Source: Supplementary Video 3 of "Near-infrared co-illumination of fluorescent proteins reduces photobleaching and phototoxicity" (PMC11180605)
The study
The authors add near-infrared (NIR) light at about 900 nm to the visible light that excites fluorescent proteins, and test in gels, mammalian cells and bacteria whether this changes fluorophore fading and light damage to cells.

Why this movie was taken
It is part of the test on migrating cells. Primary mouse bone-marrow neutrophils expressing LifeAct-GFP (a green label for filamentous actin, shown in grey) move in a fibronectin-coated PDMS chamber 4 µm high at 37 °C. Single wide-field fluorescence view. The whole field receives 470-nm light (probably the strong setting, 20 W/cm2, 200-400 ms every 1 s); a spot about 80 µm wide, typically covering 2-3 cells, also receives 900-nm light (2 kW/cm2). Red arrows mark two cells, probably those in the NIR spot, but this is not stated in the available text. Printed clock 0 to 295 s; 60 frames, so about 5 s apart. Scale bar 10 µm.

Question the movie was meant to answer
Do the brightness and movement of cells over about 5 min depend on whether they also receive NIR light?

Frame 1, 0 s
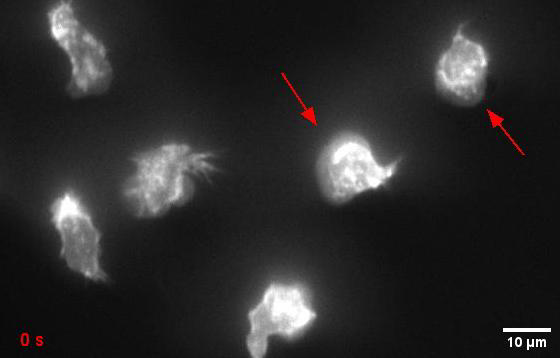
Neutrophils crawl by dividing themselves into a front, where Arp2/3-driven branched actin pushes out a thin lamellipod, and a rear, where myosin II contracts the cortex and pulls in the uropod. Signalling by Rac at the front and RhoA at the back is known to maintain this split, and the 4 µm ceiling lets the cells push against two surfaces. LifeAct-GFP binds filamentous actin, so its signal reflects both where filaments are and how much GFP still fluoresces. Blue light bleaches GFP and can generate reactive oxygen species through GFP and cellular flavins, which may stall migration. The test is whether added 900-nm light, perhaps by emptying GFP's long-lived dark states, slows either loss, or instead harms cells, for example by heating.

At the start all six cells have actin-rich, irregular shapes, and several look polarised. The arrowed central cell has a broad, fainter rim, probably a lamellipod, in front of a dense actin arc, and tapers opposite into a bright point, probably its uropod. The other arrowed cell also narrows to a tail, while an unarrowed neighbour bears a tuft of actin spikes, perhaps retraction fibres. Brightness already differs between cells, so each must be judged against its own start; one frame cannot show movement.

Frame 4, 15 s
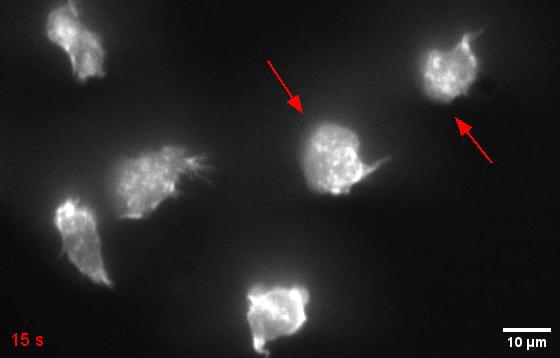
Both arrowed neutrophils are crawling, so their front-rear machinery works under illumination so far. The central cell advances its broad front about 3 µm in 15 s (roughly 12 µm/min, a normal neutrophil pace) while its rear narrows to a thin strand. Myosin II contraction is probably drawing the rear forward while residual adhesion to fibronectin stretches the tail. Its dense actin arc breaks up within 15 s; as the rest of the cell stays bright, local filament turnover explains this better than bleaching. The other arrowed cell bulges out on one flank and shifts that way, probably steering by moving Rac activity to a new site.

Unarrowed cells differ: the spiky one also advances, its tuft trailing behind, which supports retraction fibres. The lowest cell draws in its tail lobe, the upper-left one withdraws its broad lower edge, and the lower-left one barely moves. Fading is still too slight to separate the groups from actin rearrangement.

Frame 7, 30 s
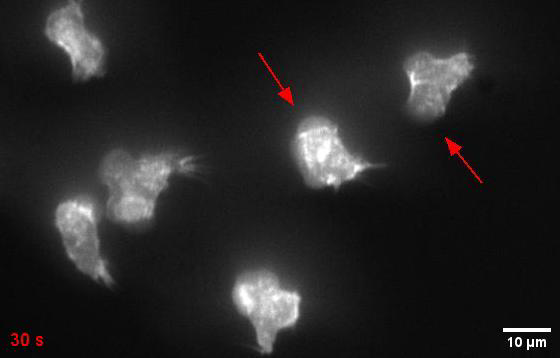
Three neutrophils are now dividing their fronts into competing protrusions, two of them unarrowed, so this exploratory behaviour is not peculiar to the arrowed cells. The upper-right arrowed cell first spreads a broad, faint rim, then splits it into two lobes, each reaching about 3-4 µm. A bright actin bar appears between them and becomes a concave, actin-rich edge. Probably Rac-driven branching persists in the lobes while bundled, perhaps myosin-loaded, actin holds back the edge between. Its thin tail shortens into a blunt rear.

The spiky unarrowed cell also forms two lobes with its tuft still anchored, and the lowest cell pushes out a new lobe beside its old one.

The central arrowed cell keeps a single front, advancing about 2 µm as its tail stays stretched. Dense actin clusters reappear within it, supporting turnover over bleaching for the lost arc. It remains bright while several unarrowed cells look slightly dimmer, but the other arrowed cell dims too as it spreads, so NIR protection is not yet separable.

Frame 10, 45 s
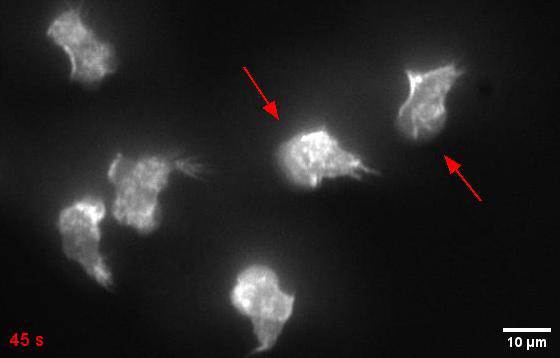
The branching neutrophils are settling on one front each, as expected if protrusions compete for limited Rac activators and actin subunits, or if membrane tension from the stronger lobe suppresses the weaker. In the upper-right arrowed cell, the upper lobe collapses first, leaving a pointed corner and a bright concave edge, while the lower lobe gains about 4 µm and fills with actin ribs. The bundled actin between the lobes has thus become a retracting flank, probably through myosin contraction. The spiky unarrowed cell does the same: its upper lobe shrinks to a thin actin edge as the lower advances about 2 µm. The lowest cell also draws in its side lobe.

The central arrowed cell instead steers: its old front is replaced by a dense actin edge as a faint lamellipod spreads sideways by 3-4 µm, and its tail splits into strands.

The upper-left unarrowed cell also widens one edge, so motility persists in both groups. The central cell and the unarrowed lowest cell are equally bright, but both also began brightest, so brightness itself does not separate the groups. Summed over the whole cell, the lowest has lost about 14% of its LifeAct-GFP signal and the central one about 5%, too small a gap to prove protection.

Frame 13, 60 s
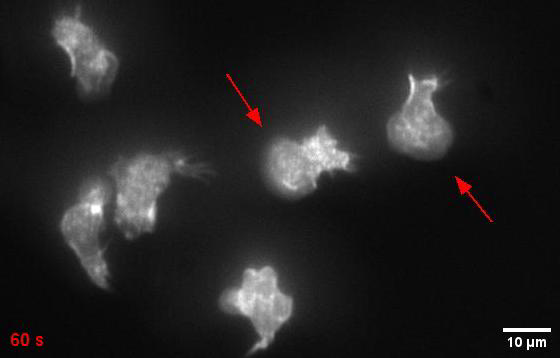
Both arrowed neutrophils now consolidate polarity, with a broad, fainter front expanding as the actin-dense rear draws in. In the upper-right cell, the winning lobe widens from about 10 to 14 µm and advances about 4 µm, while the opposite end narrows to a neck between two bright corners with trailing fibres. The former side corner is now part of the rear, probably because RhoA-myosin contraction squeezes there while adhesions hold the corners. The central cell's new front gains about 3 µm; its tail strands collapse about 5 µm to a blunt end, consistent with adhesion release, and dense actin remains behind a waist.

Unarrowed cells remain active: the upper-left and previously quiet lower-left cells extend faint protrusions of about 3 µm. The spiky cell gains only about 1 µm, its tuft still anchored, and the lowest cell breaks its rounded front into several lobes over a fixed tail.

The lowest cell and the central cell's spreading front both dim, but for different reasons. The central cell's whole-cell signal is almost unchanged, so its front is mainly thinning as actin spreads out. The lowest cell has lost about 15% overall, which suggests bleaching. The spiky cell has so far lost little, so the groups still overlap. Light damage has stopped neither group.

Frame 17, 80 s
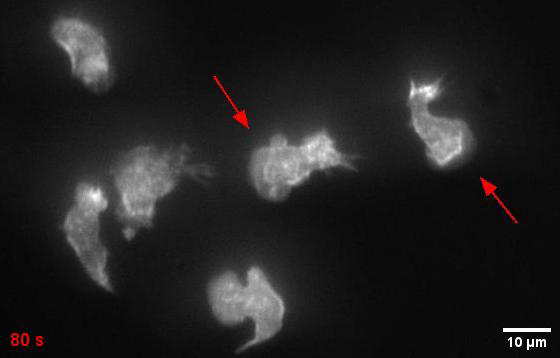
The upper-right arrowed neutrophil turns by moving its front rather than marching straight on. One flank retracts about 5 µm, mostly between 60 and 70 s, as the opposite side gains 4-5 µm. Its rear corners barely move, so the body bends over a narrowing neck. Rac activity has probably shifted to the new side while myosin contracts the old one. By 80 s a dense actin arc lies behind a faint new rim, perhaps where lamellipodial actin is compacted into bundles.

The central arrowed cell advances about 3 µm by 70 s, then stalls and reshapes its rim into a small bud; its fibre-tipped rear stays anchored.

Lobe competition continues in the unarrowed lowest cell: a side knob swells into a broad front as one upper lobe vanishes, and the tail swings with the turn. The spiky cell extends only a small knob, while the upper-left cell draws its protrusion back.

The lowest and spiky cells look duller while both arrowed rears stay bright, which hints at slower bleaching, but dense rear actin could also explain it.

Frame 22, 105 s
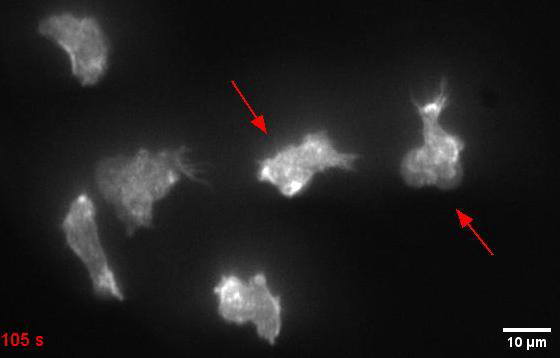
The upper-right arrowed neutrophil turns again, by swapping its front. The rim it had just built collapses by 90 s into a dense actin flank, while faint lamellipodia spread on the opposite side, gain about 4-5 µm and divide into lobes. Rac activity has probably moved there. After 90 s its rear corners draw together and the bright rear slides about 4 µm forward, leaving fibres behind. This suggests myosin is pulling on adhesions that are finally yielding.

The central arrowed cell loses its front, which withdraws about 2 µm. An intense actin spot appears on its flank at 90 s and broadens as the old front condenses into bright edges, probably local assembly and contraction. Whether NIR contributes is unclear.

Among unarrowed cells, the spiky one spreads a faint front about 3 µm, the upper-left cell advances its upper end by a similar distance, and the lowest cell releases its tail while its former front shrinks and brightens. That brightening without an arrow shows that actin compaction can mask bleaching. The spiky and upper-left cells look duller, still only suggesting NIR protection.

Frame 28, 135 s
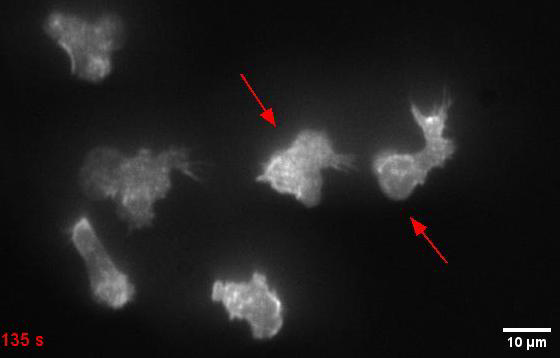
The upper-right arrowed neutrophil commits to one of its competing lobes, showing that its lobe selection still works under illumination. By 120 s one lobe has drawn in, leaving a ragged flank, while the other carries the front about 6 µm sideways. A dense actin edge forms there, then opens into a rounded front by 135 s, probably as compacted filaments disassemble and branched assembly resumes. The rear slides only about 2 µm, its fibres still attached, so the body bends into a narrow bridge.

The central arrowed cell rebuilds a front: its intense actin spot disperses by 120 s as a faint lobe grows 2-3 µm beside it. The spot was therefore transient, arguing against lasting damage.

The unarrowed lower-left cell reverses its polarity. The end that was protruding until about 70 s is now a thin rear, drawn in about 5 µm, while the former pointed tail spreads into a broad front. The spiky and upper-left cells extend faint lobes of about 3 µm.

The groups now separate in whole-cell signal. All four unarrowed cells, the still-bright lowest one included, keep about 66-75% of their starting LifeAct-GFP. The central cell keeps about 84%. The upper-right cell looks fainter only because its area has grown by half; its total has not fallen. Thinning cannot explain this contrast, which favours slower bleaching in the arrowed pair.

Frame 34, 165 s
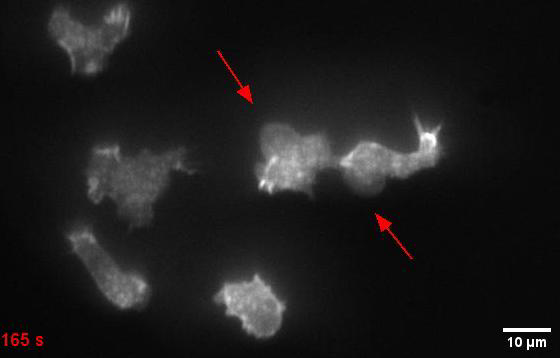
The upper-right arrowed neutrophil drives its front toward its neighbour, then redirects it once there. A smooth, faint lobe bursts past its dense actin ring by 140 s; the ring disperses by 150 s as the front advances about 5 µm to the central cell's trailing fibres. A bleb would look like this: pressure lifts membrane off the cortex, which is left behind as an actin scar. Confined neutrophil-like cells lacking the WAVE complex advance by such protrusions (PMC6805013), but fast branched assembly remains possible. From 155 s a new lobe grows sideways about 2-3 µm, and by 165 s the old leading corner has condensed into a bright point. Contact may have locally damped Rac, but this cell also turned when alone. Its bright rear follows about 4 µm, so contraction still keeps pace.

The central arrowed cell repolarises too: a smooth lobe expands about 5 µm as the adjacent old corner compacts into bright actin streaks and another lobe withdraws.

Unarrowed cells remain motile. The lower-left one advances about 3 µm, the upper-left one extends an arm, and the lowest one rounds up as lobes retract. The spiky cell's front collapses into actin-rich edges, yet its body stays dull, favouring bleaching. The lowest cell matches the arrowed bodies in brightness only because it began among the brightest: it has lost about 40% of its own signal, against about 20% in the central cell and none in the upper-right one.

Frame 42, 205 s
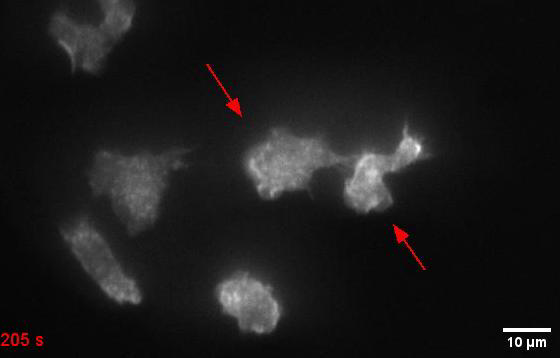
The upper-right arrowed neutrophil commits to its new sideways lobe, so repolarisation and rear contraction still work late in the exposure. The lobe advances about 4-5 µm by 200 s while the dense actin at the old leading corner disperses by 180 s. Its flanks then draw in to a neck, and the bright rear slides about 4 µm on a shrinking set of fibres. By 205 s actin condenses across the front, which slips back about 1 µm, probably as contraction overtakes branching.

The central arrowed cell drops its smooth lobe and moves away from its neighbour: a broad edge gains about 2-3 µm on the far side as the rear stretches into a thin strand.

Unarrowed cells advance less: the spiky one gains under 2 µm, the lower-left one extends a small bud but withdraws it, and the lowest barely travels. All four now hold only about 52-58% of their starting LifeAct-GFP. The lowest still looks bright because it began bright and is compact, and its loss suggests that it lies outside the NIR spot. The central cell keeps about 70-75% and the upper-right cell has lost nothing, supporting NIR protection. The upper-right cell's total has even risen a little, which slower bleaching alone cannot do; it may have moved into stronger blue light or better focus.

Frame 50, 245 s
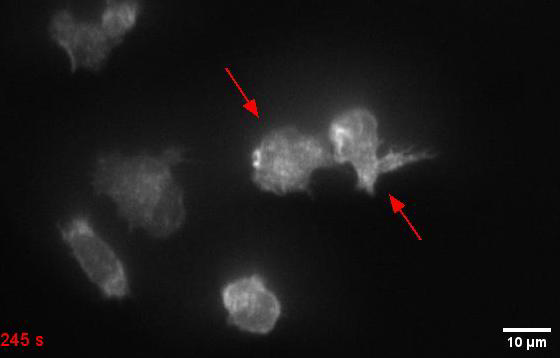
The upper-right arrowed neutrophil reverses its front, so it can still rebuild polarity after about four minutes of exposure. Actin first condenses into a bright band at the neck by 215 s. A fainter lobe then bulges out beyond that band by 220 s and grows about 8-9 µm by 245 s, while the old front narrows and draws in about 4 µm to become a second tail. Rac activity has probably moved to the new lobe and myosin taken over the old front, although pressure from that contraction could also have pushed out the lobe. The bright rear loosens into fibres by 230 s, and dense actin appears beside the new lobe by 240 s, so this cell relocates its filaments. Its choice of the sideways lobe was therefore temporary.

The central arrowed cell advances about 2 µm by 220 s, then withdraws about 3 µm as its edge actin condenses from an arc to a spot, probably through contraction.

The unarrowed spiky cell extends a faint lobe about 4-5 µm, showing that dimming has not stopped its motility. The lower-left cell's leading end retracts about 3 µm, and the lowest rounds up and hardly moves. The arrowed pair together keeps about 80-85% of its starting signal, while each unarrowed cell, including the bright lowest one, is down to roughly half, so the contrast expected of NIR protection has widened.

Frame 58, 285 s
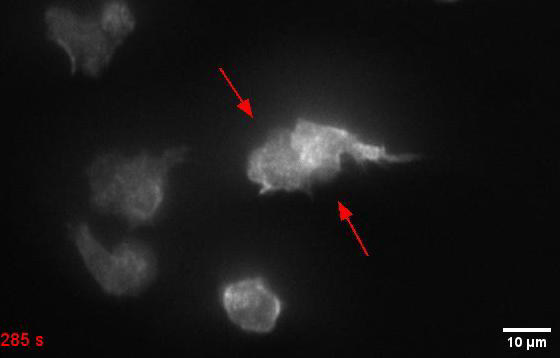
The upper-right arrowed neutrophil turns its new lobe into a working front and slides over or under its neighbour, so its motility persists late in the exposure. The dense actin beside the lobe disperses by 260 s, and the front, which moves about 8 µm in all, then advances a further 5 µm across the central cell. The second tail is drawn in by about 280 s while the older fibre-tipped tail stays attached and stretches, probably because myosin pulls in the less adherent one. Overlapping a neighbour weakens my earlier idea that contact damps Rac. The overlap adds two cells' GFP, so its local brightness is not evidence of protection; the pair's summed signal is.

The central arrowed cell loses its actin spot by 260 s, but barely travels.

The unarrowed lower-left cell turns sharply, pushing out a lobe about 6 µm sideways as its rear thins to a tail, so it too can still repolarise. The spiky cell retracts one edge about 4 µm, and the lowest withdraws a short bud. Movement therefore does not clearly separate the groups. The two arrowed cells together hold about 77% of their starting LifeAct-GFP, whereas the four unarrowed cells, the lowest included, hold only about 40-50%, favouring slower bleaching under NIR.

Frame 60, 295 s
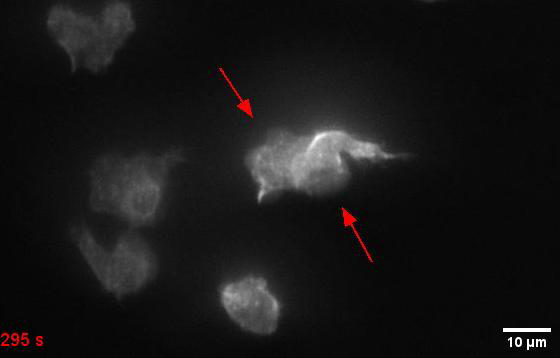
The upper-right arrowed neutrophil swings its front once more, this time sideways across its neighbour, so it keeps repolarising to the end of the exposure. Its leading corner draws in about 3-4 µm and condenses into a smooth actin arc by 295 s, while a fainter lobe swells about 3 µm from the opposite flank. Myosin probably contracts the old corner as branched actin, or pressure from that contraction, pushes out the lobe. The fibre-tipped tail still holds, so the cell bends around its neck instead of travelling.

The central cell stays put; its edge pulls inward beside a sharpening, actin-rich corner that is probably pinned by adhesion.

The unarrowed cells change little in these 10 s. Over the whole movie cells in both groups slow: the central one from about 9 to 3 µm/min, the lowest from about 5 to 1 µm/min as it rounds and nearly stops reshaping. The lower-left cell does not slow, so light damage is possible in some cells but not shown. The arrowed pair ends with about three quarters of its starting LifeAct-GFP, the four unarrowed cells with 39-50%. That holds even for the lowest cell, which merely began bright. This fits slower GFP bleaching under NIR, although the spot position is unconfirmed and only two cells carry arrows.

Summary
Neutrophils crawl by pushing out a front, probably through Rac- and Arp2/3-driven branched actin, while myosin contraction pulls in the rear; LifeAct-GFP shows the filaments but not these regulators. All six cells remodelled during the exposure. Fronts split into lobes at 30 s, and by 45 s several cells had kept one lobe and withdrawn the other. Collapsing edges often condensed into bright actin, which later dispersed.

The upper-right arrowed cell repeatedly swapped fronts (80, 105, 245 s), dragged a fibre-tipped rear, reached its neighbour by 150 s and overlapped it by 285 s, a net shift of about 30 µm. The central arrowed cell moved about 16 µm, mostly before 80 s, then mainly reshaped. The four unarrowed cells shifted roughly 4-11 µm. The lower-left one reversed its polarity near 115 s and turned again by 285 s, while the lowest rounded up and almost stopped. Whole-cell LifeAct-GFP fell to 39-50% of its start in all four unarrowed cells, but only to about 76% in the arrowed pair.

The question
For brightness, the movie supports protection in the arrowed cells, if these are the NIR-lit ones. Summed signal falls about 5% per minute in the pair and 15-19% per minute in the unarrowed cells, roughly a three- to fourfold difference, and summing is unaffected by the overlap. The lowest cell looks bright at the end only because it started bright; it faded like the other unarrowed cells, so it probably lay outside the spot. GFP's long-lived triplet state absorbs near 900 nm, and emptying it should slow bleaching (PMC12672575). Two cautions remain. The central cell alone had faded by about 25-30% at 205 s, against 42-48% in the unarrowed cells, so its benefit is nearer twofold. The upper-right cell's total rose by 10-20%, which slower bleaching cannot cause; uneven blue light or focus may contribute. Dense actin in the central and lowest cells was clipped at first, so their losses are slightly understated.

For movement, the arrowed cells were faster from the start, so their longer travel cannot be credited to NIR. Both groups slowed: upper-right from about 14 to 8 µm/min, central from 9 to 3, lowest from 5 to 1, though the lower-left cell did not. NIR did not stop migration, but with two arrowed cells and no field without blue light, protection of motility is not established.

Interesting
First, actin condenses where lobes lose: concave edges at 45 s and compact spots or arcs later. Contraction may turn a failed front into a flank or rear. Some winning lobes, at 140 and 220 s, burst smooth and faint past a dense actin band that then disperses, as blebs do in confined neutrophil-like cells lacking WAVE (PMC6805013). The sequence is clear, the mechanism moderately likely. Imaging myosin light chain and a Rac sensor, with ROCK or Arp2/3 inhibitors, would test it.

Second, tail fibres can stay anchored for minutes. The spiky cell's tuft persists from 0 to at least 205 s while its body moves only about 6 µm, whereas the upper-right cell's rear slides forward. Slow adhesion release may limit travel; I am moderately sure. Blocking integrins or varying fibronectin would test this.

Third, the upper-right cell reaches its neighbour and then overlaps it, despite the 4 µm ceiling. This could be chance, a chemical cue such as LTB4, or guidance by trailing fibres. Confidence is low from one encounter. Tracking many pairs with LTB4-receptor blockade, plus confocal sections to show which cell lies above, would help.

